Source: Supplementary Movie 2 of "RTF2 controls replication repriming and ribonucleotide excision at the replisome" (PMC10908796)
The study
The authors ask what the replisome protein RTF2 does in mammalian cells. They delete the Rtf2 gene in mouse embryonic fibroblasts (MEFs), using a conditional allele and a virus that delivers Cre recombinase, and examine growth, DNA replication, nuclei and cell division.

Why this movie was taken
It is one of three example movies from live imaging of cells with and without RTF2. Cells carry GFP-tagged histone H2B, which marks chromatin; it is shown here in greyscale, brighter meaning more GFP signal. Brightness may differ between cells because expression differs. Cells were infected with Cre, plated in glass-bottom dishes and imaged every 10 min according to the methods. The file has 35 frames in a single panel of 312 by 312 pixels, with no clock or scale bar visible in the frames supplied. The exact genotype of the cells in this movie, the MEF line and the time after Cre are not stated; RTF2-deficient MEFs are likely.

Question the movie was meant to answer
How do the nuclei and chromatin of these cells look and behave over time, including during any division that occurs?

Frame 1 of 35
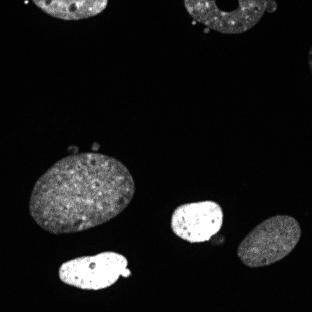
These are mouse fibroblasts seen only through their chromatin: H2B-GFP sits in the nucleosomes, so cytoplasm and cell borders are invisible. Normally a fibroblast copies its genome once in S phase, condenses it, and separates the sister chromatids into two smooth, equal nuclei. RTF2 travels with the replisome. If its loss leaves DNA under-replicated or damaged, chromosomes could enter mitosis still entangled or broken, and pieces left behind would be wrapped as micronuclei. The movie can test whether such errors arise here.

All the cells in view are in interphase, with decondensed chromatin inside rounded outlines, dark gaps that are probably nucleoli, and in several nuclei brighter foci, probably the clustered pericentromeric heterochromatin (chromocentres) typical of mouse. Many nuclei are already abnormal. The largest covers roughly three times the area of the smooth, dim one nearby, suggesting extra DNA, though spreading also enlarges nuclei. Small chromatin bodies, probably micronuclei, lie beside it and beside the nucleus with a large central hole, while one strongly expressing nucleus carries a bud that still appears attached. These look like the products of earlier faulty divisions, but no division has been seen yet, and without a control or confirmed genotype they cannot be pinned on RTF2 loss. Differences in brightness mostly reflect expression, not DNA content.

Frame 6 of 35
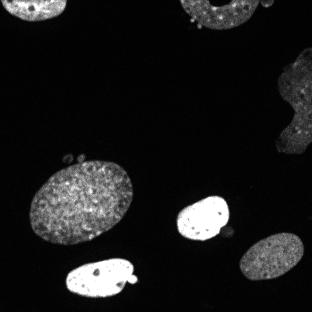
The cells are migrating and, apart from one nucleus to watch, remain in interphase: over about 50 minutes no chromosomes align or separate. A fibroblast has crawled into view carrying a large, dim nucleus with two broad lobes joined at a deep waist. Such a shape can follow a failed or incomplete chromosome separation, though squeezing or lamina defects could also produce it.

The small chromatin bodies travel with their nuclei. The two beside the largest nucleus draw closer together but neither rejoins it, which fits separately wrapped micronuclei lodged in the same cytoplasm. The bud on the bright elongated nucleus likewise persists, and the compact bright nucleus keeps a much fainter body beside it, which may hold little H2B-GFP or lie partly out of focus.

The largest nucleus has become coarser and more mottled. This could be the start of chromosome condensation, but other nuclei change in sharpness or brightness around the same time, so a focus shift could contribute. Discrete threads and loss of the smooth nuclear outline would confirm mitotic entry.

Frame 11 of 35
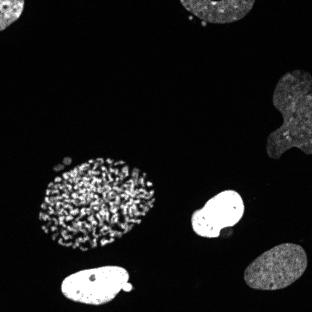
The cell with the largest nucleus is entering mitosis: its chromatin has condensed into short, separate threads. The earlier mottling appeared in one step, as the neighbours also sharpened, and then held level, so focus explains most of it. Real coarsening builds over the next 40 minutes while the nucleus swells by about 13%, and individual chromosomes resolve within the last 10. CDK1 and condensin probably drive this compaction, which concentrates H2B-GFP and brightens each thread. The smooth rim is gone but the chromosomes still fill the old oval, so the cell is in late prophase or has only just lost its envelope; H2B cannot distinguish these.

Roughly 100 pieces can be separated in this one section, which looks too many for a diploid mouse set of 40 and supports extra DNA, although one chromosome can be cut into several segments by the optical section. The two micronuclei show no comparable threads, perhaps because their small contents condense poorly or out of step.

The neighbours stay in interphase. The compact bright nucleus indents progressively around its faint companion, and the lobed nucleus remains deeply notched.

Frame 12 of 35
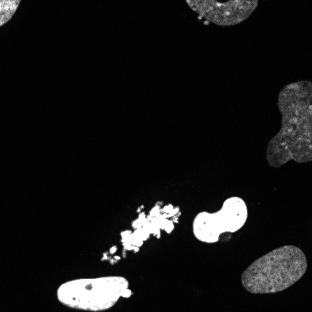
The nuclear envelope has now broken down and the cell is in prometaphase: within 10 minutes the chromosomes dispersed through the whole oval have gathered into a ragged, compact band. Spindle microtubules, unseen here, have probably captured the kinetochores and drawn them inward. Tighter packing concentrates H2B-GFP to saturation, hiding individual chromosomes, and some may lie outside the optical section as the cell rounds up.

Congression is incomplete. A separate cluster of chromosomes lies beyond one end of the band and a small pair sits off its flank. Stragglers are normal this early, so these could still join; alternatively they are poorly attached chromosomes, broken fragments lacking centromeres, or part of a multipolar spindle, which extra DNA and centrosomes would favour. The two micronuclei are no longer visible as separate bodies. They may have left focus, but the small pair lies on the flank where they sat, so it may be their chromatin, now condensed. In human RPE-1 cells, chromatids from micronuclei often build poor kinetochores and misalign (PMC6051344).

The neighbours remain in interphase, though the compact bright nucleus now pinches from both sides into a dumbbell, a deformation without condensation and therefore not a division.

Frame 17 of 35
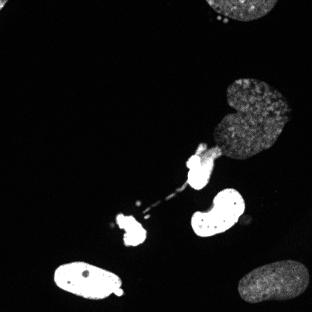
The cell has divided its chromosomes between two poles, but some chromatin failed to separate. Over about 30 minutes most stragglers joined a plate, though a small body stayed off it; anaphase followed within the next 10. This two-way split makes the multipolar spindle I raised unlikely. A persistent outlier could be an acentric fragment, which lacks a kinetochore and so cannot hold the spindle checkpoint, but an unaligned chromosome is also possible.

As the sister masses parted, two chromatin strands linked them, one with irregular lagging material. Now a single beaded thread trails from one daughter and ends short of the other: it may have snapped, or thinned below detection. Under-replicated DNA, unresolved catenanes or fused chromosomes could each produce such bridges; H2B cannot distinguish them. Small bodies left near the other daughter are candidate micronuclei.

The pinched neighbour has relaxed into a kidney shape, confirming reversible deformation. The lobed nucleus looks coarser, but still has a clear outline.

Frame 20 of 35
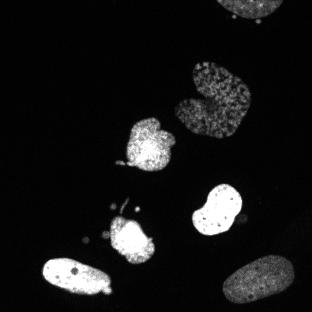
The daughter cells are leaving mitosis and rebuilding interphase nuclei, but both inherit the segregation error. As CDK1 activity falls, condensin-driven compaction is probably reversed and new envelopes form. The daughter nearer the lobed neighbour opens first: its chromatin swells and dims from saturation into a granular nucleus, with lobes that partly merge. Its sister lags, still densely packed in the centre.

The bridge parted within the first 10 minutes. It leaves a beaded stub on the first daughter and a separate rod near its sister, with a widening gap between, so breakage is now more likely than thinning alone. Both remnants stay thread-like while the main nuclei decondense. Four rounded bodies now accompany the lagging daughter, probably micronuclei; the fourth could have separated from the nucleus or come into focus. H2B does not show whether they have envelopes or whether cytokinesis is complete.

The lobed nucleus has coarsened into sharp speckles, much as the first cell did in early prophase, so it is probably entering mitosis, although no separate chromosomes are visible yet.

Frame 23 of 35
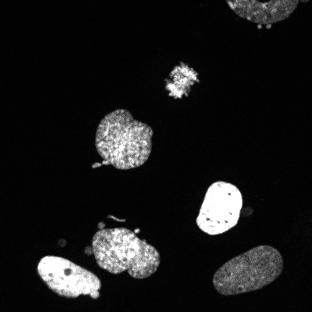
The lobed cell has entered mitosis, as its coarsening suggested. Within 10 minutes its chromosomes become distinct and draw together into about half the former area; the smooth outline is gone and only a trace of the notch remains, so envelope breakdown has probably occurred. By the next time point they form one ring, consistent with a prometaphase rosette around a nascent spindle seen nearly end-on. Now the ring has become a ragged mass with two dense ends and a paler middle. This is probably the same ring or an incomplete plate seen tilted; the ends have not drawn apart, so there is no sign of anaphase. Both lobes thus contributed to one mitosis. No straggler is evident in this section.

The lagging daughter has caught up: its dense core has dispersed into a granular, two-lobed nucleus, while its sister swells but stays notched. The bridge stub and curved rod remain thread-like, and the rod's free reorientation supports breakage. The small bodies also persist outside the main nucleus, so the segregation error is carried into interphase rather than repaired by nuclear reassembly.

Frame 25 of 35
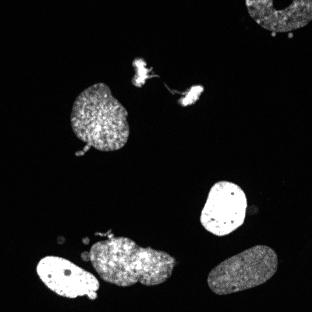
The formerly lobed cell has gone through anaphase and, like the first, has not separated its chromatin cleanly. At 10 minutes its chromosomes form one compact, striated mass, probably a tilted plate or the very start of anaphase. Within the next 10, separase has presumably cut cohesin and the spindle has pulled two dense masses well apart. Thin threads trail from both toward each other, roughly in line but with a gap between. Their length and alignment suggest a stretched bridge that has broken or thinned out of detection. Long trailing chromosome arms remain possible. Two faulty divisions in one field point to a recurring problem, such as unresolved DNA links, though without a control this cannot be assigned to RTF2 loss.

The earlier daughters keep expanding into interphase: one has a shallower notch but retains its stub, while the other elongates yet stays two-lobed. The free rod now lies against that nucleus beside a small bright body, kinked and beaded. Contact or overlap is visible, but not reincorporation.

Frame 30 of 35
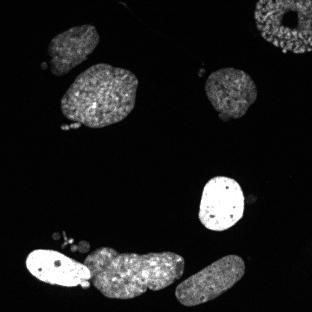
The second division's daughters have rebuilt interphase nuclei, again leaving chromatin outside. Most decompaction takes about 20 minutes: the dense masses swell and dim into granular nuclei, with small bodies, probable micronuclei, beside each. The bridge is not reabsorbed. Within 10 minutes of anaphase its thread parts from one daughter and shortens into a forked fragment that then stays outside that nucleus. A spike still projects from the other daughter after 30 minutes; later a faint, very long thread appears, arching from the fragment to a brighter end near where the spike had been, clear of the retreating nucleus. The bridge was therefore probably not fully broken at the anaphase gap but stretched below detection. Whether it still reaches that nucleus cannot be told.

The nucleus with the large hole is now in prophase. Its chromatin coarsens, then resolves into short threads within an intact-looking outline, the third mitotic entry. Doughnut-shaped nuclei are a marker of chromosomal instability (PMC10822581), and a companion movie of this study shows a cell that fails to divide leaving one, so this cell may carry an earlier failed division.

Among the first division's daughters, one keeps its beaded stub, while the other gains a third lobe. The free rod moves away from that nucleus to lie among its micronuclei, so their earlier contact was not reincorporation.

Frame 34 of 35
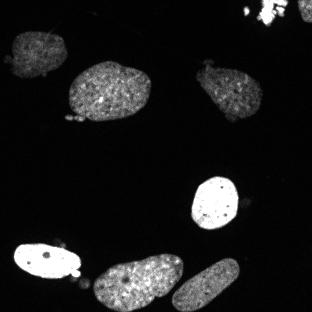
The third cell has moved from late prophase into prometaphase: threads still sharp at 10 minutes collapse into a saturated, ragged mass by 20, so its envelope has probably broken down. Arms still protrude and a separate chromatin body lies off the mass. This could be a late-congressing chromosome, an acentric fragment or an inherited micronucleus; no anaphase is visible in the part of the cell in view.

The second division's daughters may still be tethered. One nucleus is drawn into a teardrop whose tip now touches the bridge fragment and points along the faint thread, while a fine filament projects from the other toward the thread's brighter end. That end has drifted in the same direction as this second nucleus over the past half hour, as an attached strand would, although the stretch between them stays below detection. In other cells, actomyosin forces pull on such bridges and are needed to break them (PMC7347108), though migration could also shape the nucleus.

The first division's three-lobed daughter smooths back to two lobes, while its sister keeps the stub. The rod is no longer visible and the micronuclei spread around the neighbouring bright nucleus; loss of focus or overlap may hide the rod, so repair is not shown.

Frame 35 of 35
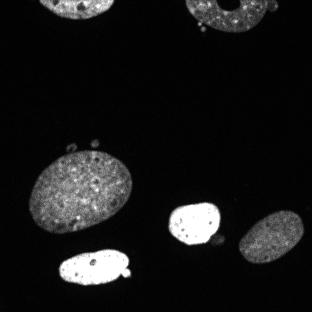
The cells have not reversed mitosis: this last frame belongs to the opening scene, apparently from just before the first frame. Most nuclei sit slightly behind their first positions, displaced opposite to the way they then migrate, by about what they cover in one interval. The first mother is whole again with her two micronuclei, and the third cell, in prometaphase in the preceding frame, has its interphase nucleus and large hole back. The true record therefore ends in that prometaphase, and its outcome is unknown.

The return does allow a before-and-after comparison. Both the first and third cells had small chromatin bodies beside them before dividing, so the body lying off the third cell's chromosomes, and some of those beside the first cell's daughters, may be inherited micronuclei rather than new losses. The bridges, however, arose during the divisions seen. The bright elongated nucleus keeps its bud throughout about 5.5 hours without dividing, so the bud is a stable deformity. Both completed divisions were faulty, which fits cycling with unresolved DNA, but linking this to RTF2 needs the control.

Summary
These fibroblasts keep cycling with abnormal nuclei and pass chromatin errors to their daughters. At the start, one very large nucleus and one ring-shaped around a large hole already have small bodies beside them, probably micronuclei. The first cell condenses by 100 minutes, loses its envelope by about 110 and enters anaphase near 150. Chromatin bridges link its separating masses, then break, leaving a beaded stub on one daughter and a free rod near the other; both main nuclei decondense from about 190 minutes. A lobed cell enters mitosis near 200 and reaches anaphase at 240, with threads trailing between its daughters; by 290 both are in interphase, with a bridge fragment left outside one nucleus and a faint thread leading from it. The ring-shaped cell is in prophase at 290 and prometaphase by about 310; the true record ends at 330 with no anaphase seen. Frame 35 returns to the opening scene and appears to come from just before frame 1. Under-replicated or entangled DNA would explain the bridges, but H2B cannot identify the cause.

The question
The movie largely answers how the nuclei behave. They are often enlarged, lobed or budded and accompanied by small chromatin bodies (frames 1, 12 and 30). Chromosomes condense and split two ways, but both completed divisions leave bridges or trailing threads (frames 17 and 25), and remnants stay outside the re-formed nuclei (frames 20 and 30). The companion "normal mitosis" movie shows what is missing here: its cell goes from separate threads to parted masses in three frames, with no strand between them and no fragment left, whereas the first cell here takes five. Small bodies lie beside some nuclei in that movie too, so only the bridges and trailing chromatin distinguish these divisions. In a third movie the cell fails to divide and re-forms one ring-shaped nucleus with two small bodies, much like the third cell here before it divides. Some small bodies may be inherited, since two of the dividing cells already had them. The cause is still open: neither this movie's nor the normal cell's genotype is stated and only two divisions finish. Later work reports that RTF2-deficient MEFs bypass the S-G2 checkpoint and form micronuclei, anaphase bridges and multilobed nuclei, and that CDK1 inhibition rescues these (PMC13440383), which fits mitosis begun before replication is complete. DNA content, envelope state and cytokinesis are unseen here.

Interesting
The first division's free rod stays thread-like through at least frame 32, about 120 minutes after the main nuclei begin decondensing. It may lack a working envelope or nuclear import. I am sure it persists, but unsure why. Lamin B1, an import reporter and cGAS could test this.

The second division's daughters may remain tethered 90 minutes after anaphase: at frame 34 one nucleus forms a teardrop pointing along the faint thread, and the thread's far end drifts with the other daughter. Tension on a bridge could deform the nucleus, as actomyosin pulls on bridges elsewhere (PMC7347108), though migration could too. My confidence is moderate. Z-stacks with a BAF or LAP2 marker, laser cutting and myosin inhibition would help.

Three cells enter mitosis in 5.5 hours despite abnormal nuclei, including one with a doughnut-shaped nucleus, which may come from an earlier failed division. If these cells lack RTF2, loss of the S-G2 checkpoint (PMC13440383) is the likeliest permit; otherwise weak p53 or undetected damage could serve. Entry is certain; the explanation is not seen here. Test it with a FUCCI or PCNA reporter, EdU in mitosis, 53BP1 imaging, DNA-content measurements and CDK1 inhibition, alongside matched controls.

